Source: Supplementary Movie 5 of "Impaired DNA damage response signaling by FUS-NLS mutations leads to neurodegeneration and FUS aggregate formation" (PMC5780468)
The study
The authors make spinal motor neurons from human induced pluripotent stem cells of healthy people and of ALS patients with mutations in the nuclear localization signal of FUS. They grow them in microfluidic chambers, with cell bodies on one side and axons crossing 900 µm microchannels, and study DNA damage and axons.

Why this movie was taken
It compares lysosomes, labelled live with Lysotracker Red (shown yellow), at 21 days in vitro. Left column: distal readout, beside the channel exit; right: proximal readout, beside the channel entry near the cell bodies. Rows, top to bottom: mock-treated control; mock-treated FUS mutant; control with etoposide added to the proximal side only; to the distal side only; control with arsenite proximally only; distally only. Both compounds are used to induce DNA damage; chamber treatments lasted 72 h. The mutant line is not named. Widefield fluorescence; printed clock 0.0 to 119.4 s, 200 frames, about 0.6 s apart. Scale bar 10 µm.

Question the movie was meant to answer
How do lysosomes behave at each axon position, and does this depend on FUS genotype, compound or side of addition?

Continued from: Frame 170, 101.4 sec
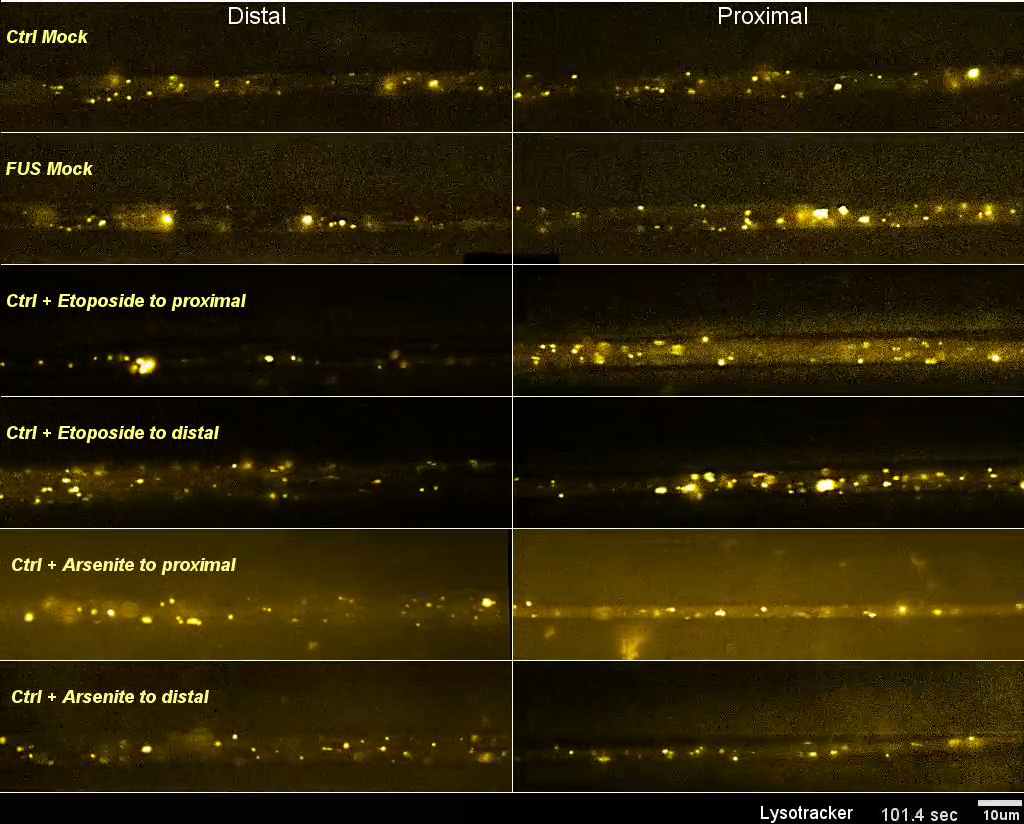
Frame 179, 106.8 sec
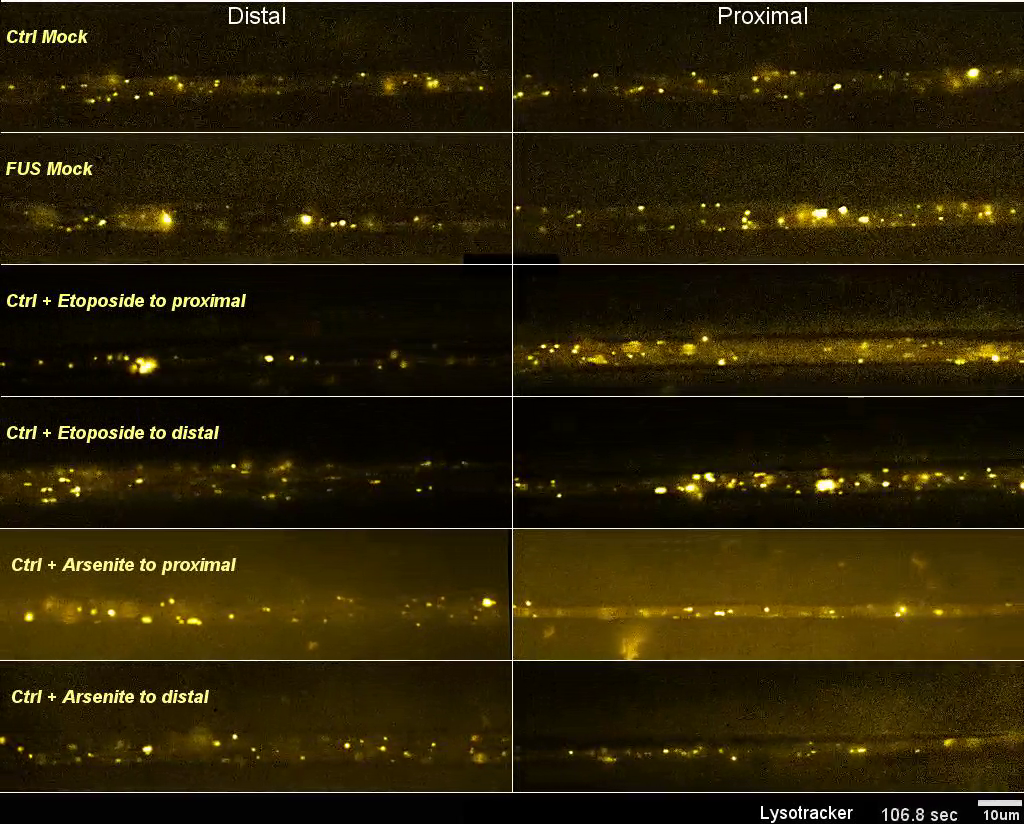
Near the proximally arsenite-treated cell bodies, the recent doublet splits and its members go opposite ways. The traveller barely stops and continues about 8 µm in its own direction. The lysosome that had been parked there sets off at almost the same moment toward the bright stationary body and reaches it about 7 µm away, averaging a little over 1 µm/s. Nothing remains at the old stop. The timing suggests that the passing organelle may have jostled or released its neighbour, though coincidence is possible. Arsenite has left these stops reversible and both motor directions usable, while distal lysosomes stay parked.

Near the proximally etoposide-treated somata, an acidic body advances some 7 µm toward a bright fixed neighbour, fastest after 104 s, and lysosomes crowd there. The distal cluster of that condition holds position.

After distal arsenite, the two lysosomes that had met appear to move apart to about 9 µm by 105 s, which fits a transient encounter, although their later identities are uncertain. Large distal FUS mutant bodies remain fixed, while control lysosomes keep redistributing.

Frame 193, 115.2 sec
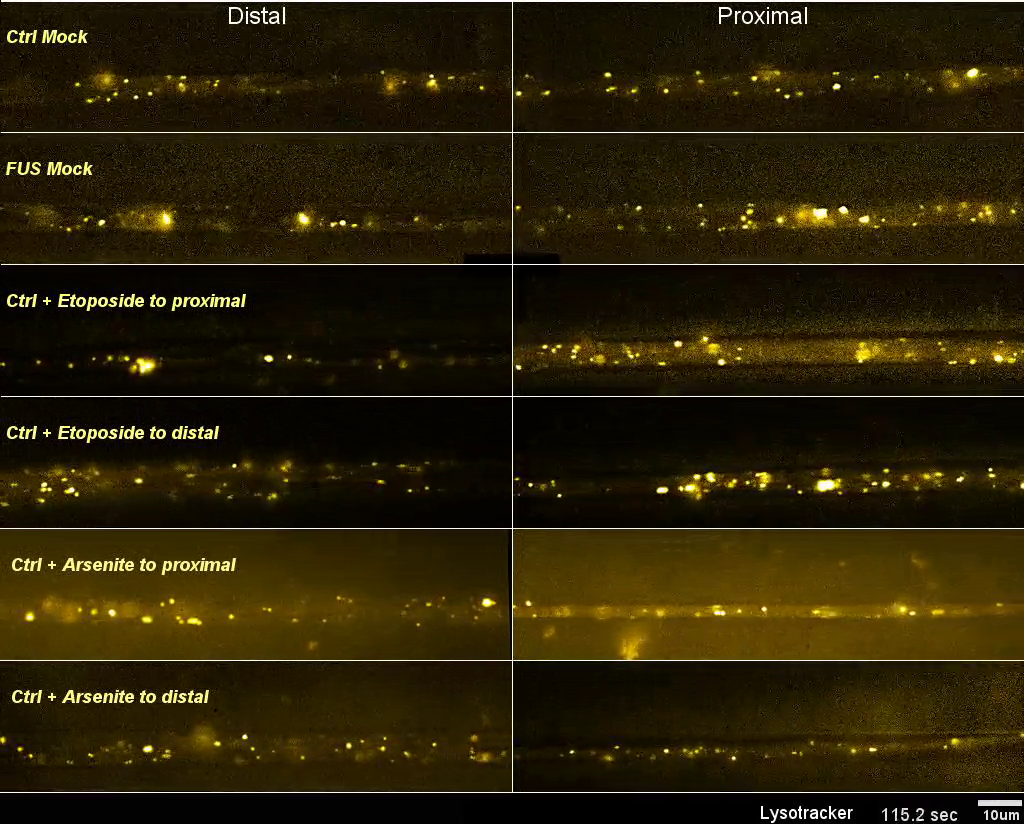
Near the proximally etoposide-treated cell bodies, motors haul a large, diffuse acidic body farther than any cargo has gone in one interval, away from the crowd at the bright fixed neighbour. It covers about 27 µm in 8.4 s, averaging about 3 µm/s without a clear stop, and ends over a parked lysosome, too close to tell contact from overlap. Such sustained travel fits strong, processive motor engagement. The body may be a large autolysosome or a cluster moving as one, though defocus could exaggerate its size. Another lysosome appears to run the opposite way, about 5 µm in the last 4 s, so drift cannot explain either move.

The distal lysosomes and cluster of this condition remain fixed, sharpening the proximal–distal contrast. After proximal arsenite, the lysosome that reached the bright stationary body passes it by 2–3 µm and stops, and another near the entry advances about 6 µm to a second bright parked body. Distal lysosomes stay parked. The large distal FUS mutant bodies hold position, whereas small lysosomes redistribute in distal control and directly etoposide-exposed axons.

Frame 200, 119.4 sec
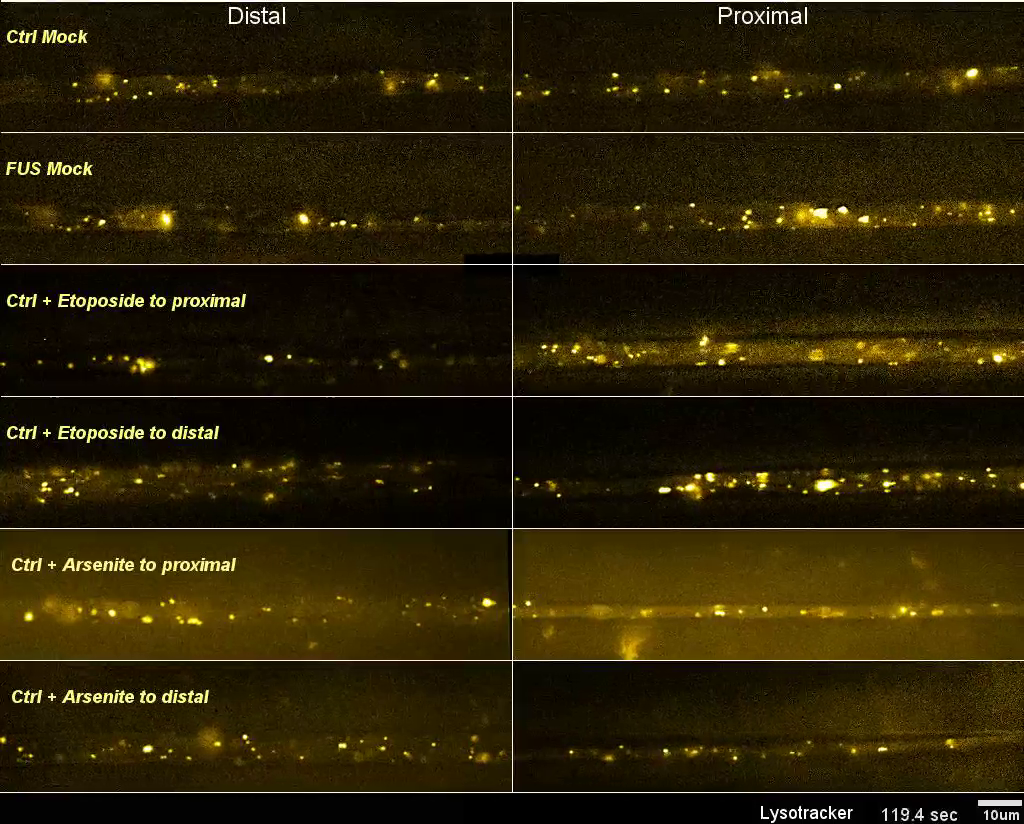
Near the proximally etoposide-treated cell bodies, motors carry the large, diffuse acidic body off the parked lysosome it overlapped. It moves about 10 µm at a fairly steady 2.5–3 µm/s, so that contact did not trap it. A bright lysosome meanwhile covers 5–6 µm the opposite way to reach a fixed body. The distal cluster and its neighbours stay put.

After proximal arsenite, a lysosome near the entry advances about 3–4 µm, while distal ones remain parked. Large distal FUS mutant bodies remain fixed, while small lysosomes rearrange modestly in control and distally treated axons.

Over two minutes, distal lysosomes thus look most arrested when either drug reached the somata, and untreated FUS mutant axons share that distal arrest. Proximal segments stayed active in all three, at about control level or above after etoposide and arsenite. Directly treated distal axons kept moving cargo, arguing against simple local toxicity. Soma-derived damage probably impairs distal transport, perhaps through motor regulation or energy supply, but the movie shows neither nuclear damage nor mechanism. One channel per condition cannot establish the effect.

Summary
Motor axons move acidic lysosomes, with late endosomes and autolysosomes, along microtubules by kinesin and dynein. Control axons showed the usual mix of runs and pauses. Near somata exposed to etoposide, motors worked throughout: one cargo ran more than 30 µm past parked neighbours (0–21 s), two passed each other head-on (85.2–89.4 s), and a large diffuse body ran about 27 µm by 115.2 s. Proximal arsenite left equally busy traffic near the somata, with a lysosome crossing some 45 µm in its first 34 s and others passing in opposite directions (18.0–22.8, 89.4–106.8 s). In both conditions the distal lysosomes stayed almost wholly parked for 119.4 s; after etoposide a few faint puncta made short runs, the clearest about 7 µm (84–91 s). After distal arsenite, proximal axons carried cargo 12–21 µm in single intervals (53.4–61.2 s). Directly etoposide-exposed distal axons kept moving lysosomes. In FUS mutant axons distal organelles mostly held position, while proximal ones ran. Soma-derived damage probably impairs distal transport, but no nuclear damage was imaged.

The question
The movie answers partly. Lysosome behaviour depends on position and side of addition. The lysosome pattern along the distal axon changed least over 6 s after proximal arsenite, then proximal etoposide, then in FUS mutant axons (decorrelation 0.03, 0.07 and 0.11, against 0.33 in control). Distal addition left it at control level (0.45 etoposide, 0.33 arsenite). Near the somata both drugs spared motility (0.45 arsenite and 0.52 etoposide to the proximal side, control 0.38), so the two compounds act alike, and FUS mutant axons (0.27) were only somewhat quieter. A companion movie of the same paper, with JC-1, shows distal mitochondria in the same three conditions mostly depolarised and nearly still, but not after distal addition, so failing energy supply is a plausible link. Large hazy distal bodies also occur in controls and are not mutant-specific. Purified FUS P525L did not directly slow kinesin-1 (PMC7957795), which fits an indirect effect. One channel per condition cannot establish genotype or drug effects.

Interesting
1. Moving lysosomes mostly share one direction in every motile segment except the distal axons exposed directly to etoposide, where they go the other way. In this group's standard orientation the common direction is toward the soma (PMC6233479), so dynein probably dominates and etoposide-exposed distal axons may send cargo outward. The bias is clear; the orientation is assumed, and a flipped recording would also explain the exception. Labelling microtubule plus ends would test it.

2. After proximal arsenite, a lysosome parked near the entry set off at almost the moment another passed it in the opposite direction (101.4–106.8 s). Passing cargo may release a tethered neighbour, or this may be coincidence. Confidence in the event is high, in the cause low. Counting restarts with and without a passing neighbour would test it.

3. Two distal bodies after proximal arsenite creep by about 1.4 and 1.1 µm over two minutes while puncta between and beyond them stay put. That argues against stretching of the whole bundle and suggests slow movement within single axons. I am fairly sure of the creep, unsure of the cause. Imaging plasma membrane, microtubules and lysosomes together would help.

